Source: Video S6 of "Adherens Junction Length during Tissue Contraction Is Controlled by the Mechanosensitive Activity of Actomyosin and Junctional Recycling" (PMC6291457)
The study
The authors film amnioserosa cells during dorsal closure in living Drosophila embryos, squeeze embryos under a coverslip to stretch these cells, and test how junction length and actomyosin respond to stretch, endocytosis and E-cadherin level.

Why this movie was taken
It follows wild-type cells after the squeeze is removed. It is not one real cell but a computed "scaled average cell" from 61 cells in 6 embryos expressing Sqh-GFP (myosin II) and Tomato-E-cadherin. Cells were segmented and aligned along the anterior-posterior axis; the mean distance from centre to boundary at each angle gives the outline, and background-subtracted myosin signal was rescaled into it and averaged. The edge of the shape is the cell boundary (junctions); the interior is the medial apical area. Colour shows myosin level, from black (0.75) to white (1.75); it appears to be a relative scale, but its normalisation is not stated for this movie. One panel, labelled WT. The printed clock runs from 40 to 300 s, with zero at stress release; 27 frames, about 10 s apart. No scale bar.

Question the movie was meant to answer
How do the average distribution of myosin and the apical outline of the cell behave over the minutes after an external stretch is released?

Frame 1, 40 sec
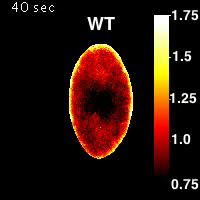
The amnioserosa is a thin epithelium covering the dorsal gap of the fly embryo, and its contraction helps draw the flanking epidermis together. Each cell carries two myosin II pools: one along the E-cadherin junctions it shares with its neighbours, and a medial actomyosin network beneath the apical surface. In other work, the medial network assembles and disperses in pulses every 1.5-6 minutes (PMC4656187), pulling the junctions inward, while junctions must shed or gather up membrane to stay straight and tense as the apex shrinks. Here the squeeze has been lifted, so the question is how a cell that was held stretched redistributes myosin and resets its apical outline.

At 40 s after release, the average cell is still a long oval, nearly twice as long as wide, and its myosin is concentrated at the boundary, mostly about 1.4 to 1.75. The medial cortex is much poorer, near 1.0 toward both ends and at or below 0.75 in the middle. The study's average of wild-type cells in its stretch experiment has the same strong rim and empty centre, so this is probably the stretched state carried over, with the medial network suppressed. The darkest middle is probably also where the nucleus lies beneath the apex, because single cells in the companion movies show a round, myosin-poor area there. Averaging 61 cells erases their corners and unsynchronised pulses, so only shared trends will show.

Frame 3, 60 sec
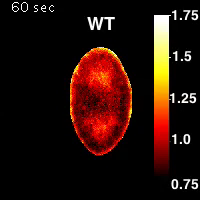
The average cell is shifting its myosin balance from the junctions to the medial network while its apex begins to shrink. Medial myosin gathers into two patches on the long axis, either side of the cell centre, reaching about 1.1 to 1.25, and the empty centre starts to fill. The boundary fades from mostly above 1.4 to a patchy 1.1 to 1.4, least at one rounded end; most of this switch falls in the last 10 s. The outline has shortened by about 6% but narrowed by only 2 to 3%.

Because the patches survive averaging, many cells probably assemble medial actomyosin together, as if release had synchronised them. Medial pulling and elastic recoil could both shorten the apex. The opposite changes need not mean myosin travels inward: separate assembly and loss, rescaling or a focus shift could contribute. The middle may lag because the nucleus lifts the apex there, which is a guess.

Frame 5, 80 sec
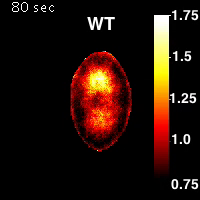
The average cell now carries its myosin mainly in the medial network and keeps shortening along its long axis. The stronger patch climbs steadily from about 1.2 to 1.5-1.7 and the weaker one to about 1.25, while the junctions fall to roughly 0.9-1.1. Cortex just inside the junctions also darkens, and the weaker patch has moved clearly closer to the cell centre, more than the shrinking outline explains. The patches are now joined by a bridge near 1.0-1.1. That pattern fits a network contracting and gathering myosin inward, though local assembly with peripheral loss would look similar.

The outline shortens by another 7% or so but narrows by only 1-2%, making the apex rounder. Shortening has hardly sped up despite much more medial myosin, so elastic recoil may still contribute, or neighbours pulling at the same time may resist. The inequality between patches could be real polarity, or a few strongly pulsing cells weighting the average.

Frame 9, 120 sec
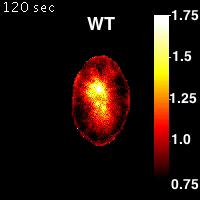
The average cell's medial actomyosin draws together into one mass near the cell centre, and its assembly appears to peak and then begin to ebb while the apex keeps contracting. The stronger patch reaches the top of the scale (1.75) by about 90-100 s, and the weaker one rises to about 1.4. Both then move toward the centre by more than the outline shrinks, and by 120 s they join in a continuous band of about 1.3-1.75. This supports inward network contraction, although assembly between the patches may also contribute. The filled centre shows that a nucleus beneath the apex does not stop the network from spanning it once the network contracts. An underlying nucleus could still explain why assembly starts on either side of the middle.

The outline shortens by about 10%, most of it by 100 s, and narrows steadily by about 5%. Shortening slows while medial myosin is at its maximum, which fits spent recoil or growing resistance. In other work on this tissue, neighbours whose myosin pulses are in phase compete and deform each other less (PMC4656187), so a pulse shared by many cells may be opposed from all sides. By 120 s the brightest region has shrunk and the edges regain some signal, perhaps early network disassembly or cells drifting out of step.

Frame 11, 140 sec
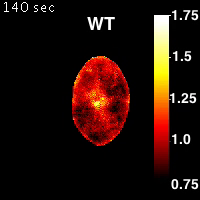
The average cell is now taking apart its medial actomyosin, and its apex, which had already nearly stopped shortening, holds still. The patches finish converging as they fade, so the central mass falls from about 1.3-1.75 to a small remnant near 1.2-1.4 beside the cell centre. The formerly stronger patch loses most, so the inequality between patches was a passing state rather than lasting polarity. Loss continues across the 20 s with no outward flow visible, which suggests local disassembly, probably by myosin dephosphorylation and actin turnover. Cells falling out of step could also flatten the average.

Junctional myosin recovers to about 1.0-1.3, most along one flank and the adjoining end, and the surrounding cortex rises too. The cell-wide mean stays close to 1 throughout, so the scale probably expresses myosin relative to each cell's own mean, and the edges must rise on it when the centre dims. In the companion movie of single cells, unscaled junctional myosin also recovers as the medial network fades, so some of the rise is probably real recruitment.

The outline shortens by only about 1% and its width is unchanged. Because shortening had slowed while medial myosin was still near its peak, the stall cannot be credited simply to loss of pulling; spent recoil or resistance may have halted the apex first. The cell has not re-expanded, so it may simply be back near its relaxed size.

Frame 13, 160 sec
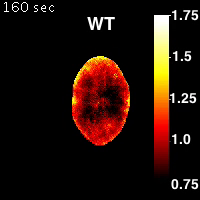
The average cell has finished dismantling its medial actomyosin, and its myosin balance has swung back toward the junctions. The central remnant shrinks steadily and is gone by 160 s, leaving the middle of the apex at about 0.75-1.0, lowest on one flank. Boundary myosin climbs to about 1.25-1.5 along one end and the adjoining flank, with smaller patches midway along both flanks. Cortex inside both ends also rises, to about 1.0-1.2. No band of myosin travels outward, so local disassembly and separate peripheral recruitment fit better than transport, though a relative scale exaggerates the exchange.

This begins to resemble the 40 s distribution, so the cells have probably completed one synchronised medial pulse. The companion movie of single cells supports this, with nearly every cell in the field assembling and losing its medial network at about the same time.

The outline is unchanged in length and width, despite the loss of medial myosin. The shortened apex therefore does not need that network to hold it. Junctions that have already shortened to fit are an unlikely explanation, because in the companion cells junctions that were nearly straight early on become wavy at this stage, carrying more length than their end points need. A return to resting size, or slow relaxation against neighbours, fits better; tension from the recovering junctional myosin is possible.

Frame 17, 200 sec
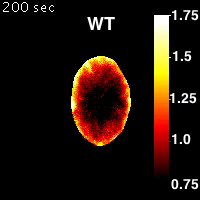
The average cell is now in the junction-dominated phase, with its medial actomyosin at a minimum. The middle of the apex empties to about 0.75 or below by 180 s, while junctional myosin keeps rising to a nearly continuous rim of about 1.25-1.75. Enrichment is strongest along one flank and the adjoining end, where a patch near 1.5 also builds just inside the junctions. Because the centre has reached the bottom of the scale, further loss there would be hidden.

The pattern closely matches 40 s, although the cell is now much shorter, so more than one condition can leave the medial network sparse. Under stretch, the study's wild-type cells stop pulsing and lose their medial foci; here the same distribution appears in an unstretched cell that has just ended a pulse. The empty middle is probably the area above the nucleus, seen again now that no network spans it.

The length holds and the width grows by only about 2-3%, mainly as small bulges midway along both flanks. The apex has probably relaxed slightly across its width without medial pulling, while its gain in shortness persists. Rising junctional myosin may help resist re-expansion, but these data cannot test that.

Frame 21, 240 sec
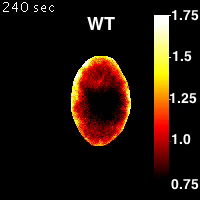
The average cell holds its new apical size while medial myosin begins to return, weakly, on one side of the cell centre. A faint patch appears there by 210 s and broadens until much of that half's medial cortex reaches about 0.9-1.05, with a small focus near 1.1. The middle stays at or below 0.75 with a sharper border, and the opposite end gains nothing lasting. This off-centre start resembles 60 s, so a second pulse may be beginning. It is far weaker and one-sided, as expected if only a few of the averaged cells restart while most stay quiet; cells pulsing out of step could look similar.

Junctional myosin remains about 1.25-1.75. The patch just inside the junctions thins as signal strengthens along the neighbouring flank, so myosin is probably redistributing or turning over locally at the cortex.

Length and width barely change, so the slight widening seen earlier has not continued. The new medial signal is probably too weak, or too recent, to shorten the apex. Because the apex holds its size through this medial minimum, the shortening outlasts the pulse that accompanied it.

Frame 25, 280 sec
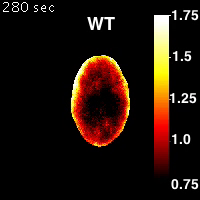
The average cell stays in its junction-dominated state, and the second pulse I suggested at 240 s does not develop. The faint medial signal on that side of the centre weakens and breaks up, mostly to about 0.85-1.0. Beyond the centre, the other half gains small, shifting foci near 1.0-1.1, so it is no longer quiet. The middle stays near or below 0.75, though its border loosens. Most cells are probably in a lull, with only an occasional focus: in the companion movie of single cells, nearly every cell's medial network is quiet at this time after the shared pulse. Cells pulsing out of step could also give a low average, but that movie does not show them.

Junctional myosin persists around the rim and strengthens modestly along the already enriched flank, where a longer stretch reaches about 1.75. The cause of this asymmetry is unclear, since the average does not show what each flank adjoins.

The outline lengthens by only about 1-2% and narrows by 1-2%, so most of the shortening is retained. That small drift could be slight relaxation, and does not suggest a return to the stretched shape.

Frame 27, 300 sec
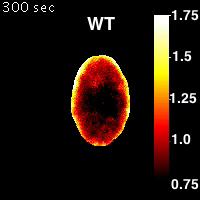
The average cell ends the movie at a steady apical size, with myosin still mainly at the junctions and only weak activity in the medial network. Medial myosin rises gradually to about 1.0-1.1 in the half nearest the myosin-rich end, while the other half's foci fade to roughly 0.85-1.0; the middle stays at or below 0.75. Such small, opposing changes fit a few cells restarting within a mostly quiet population, though the rising patch could be an early second pulse cut off by the movie's end.

The junctional rim remains about 1.25-1.75. The poorer stretches gain a little signal, but the same flank and adjoining end that led the recovery at 140 s still carry the most, so this asymmetry has persisted; whether it reflects cell polarity, neighbours or a few cells weighting the average is unknown.

Length and width are essentially unchanged. The apex stays about a fifth shorter than at 40 s, well after the single strong medial pulse ended. That persistence fits elastic return toward an unstretched size, perhaps with some contraction by the pulse. It need not mean the junctions have shortened to match: in the companion single cells they are still slightly wavier now than early after release. Junction length and membrane uptake are not measured here.

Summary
Amnioserosa cells contract their apices using a medial actomyosin network that pulls on the E-cadherin junctions, where a second myosin pool sits. At 40 s after release, the average cell is long and junction-dominated, with little myosin in the middle of its apex, much like the study's stretched wild-type cells. From 60 s, medial myosin assembles in two patches while the junctions lose signal. The patches peak around 90–110 s and merge by 120 s. The apex shortens most before 100 s, probably through medial pulling plus elastic recoil, and nearly stops by 120 s, before the medial network is gone. That network disassembles by 160 s with no visible outward flow. Junctional myosin recovers into a strong rim by 200 s. From then to 300 s, medial activity is weak and no second clear pulse appears, probably because most cells are in a lull, as in the companion movie of single cells. The apex nevertheless stays about 20% shorter and 8% narrower than at 40 s, so sustained strong medial myosin is not needed to hold the smaller size over these minutes.

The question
After release, average myosin shifts from junctions to the medial apex and back, in one transient pulse, while the outline shortens mostly before about 120 s and then stays nearly constant. The 40, 80 and 160 s frames show the exchange and the contraction; 160, 240 and 300 s show the retained size. The movie answers the descriptive question clearly for wild-type averages, from 40 s onward. It answers the mechanism only partly. Without pre-stretch, stretched or first-40-s frames here, I cannot separate recoil from active contraction or say whether cells regain their original size. The cell-wide mean stays near 1, so the values probably compare regions within a cell and do not report total myosin. Averaging also hides junction straightness and cell-to-cell variation. In the companion single-cell movie, junctions become wavy as the apex contracts and only partly straighten by 300 s, and the few cells measured regain part of the area they lose. The average's retained size is therefore not proof of a lasting reset in each cell.

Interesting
1. Medial myosin starts as two patches on the long axis that converge and merge (60–120 s). Most companion single cells measured at this stage have two clusters either side of a dark, probably nuclear, area, which favours two assembly sites within a cell over single foci at different places in different cells. I am fairly confident of the pattern, less of the nucleus as its cause. A nuclear marker with F-actin flow in single cells would test this.

2. Medial and junctional myosin change in opposite directions, twice. A scale relative to the cell mean forces some of this. In the companion movie's unscaled signal, junctional myosin still falls by about a third and recovers, so the alternation is probably real. Total apical signal there rises during the pulse, so the medial network cannot be built from junctional myosin alone. The pools could compete for activators, or respond separately to loss of stretch. Absolute intensities in many cells and photoconversion of one pool would distinguish these.

3. The apex shortens about two and a half times more, proportionally, than it narrows. Recoil along the stretched axis or resistance across the tissue could cause this. I am confident of the anisotropy, less of its origin. Varying stretch direction, laser cuts along each axis, and Rho-kinase inhibition during release would separate these.

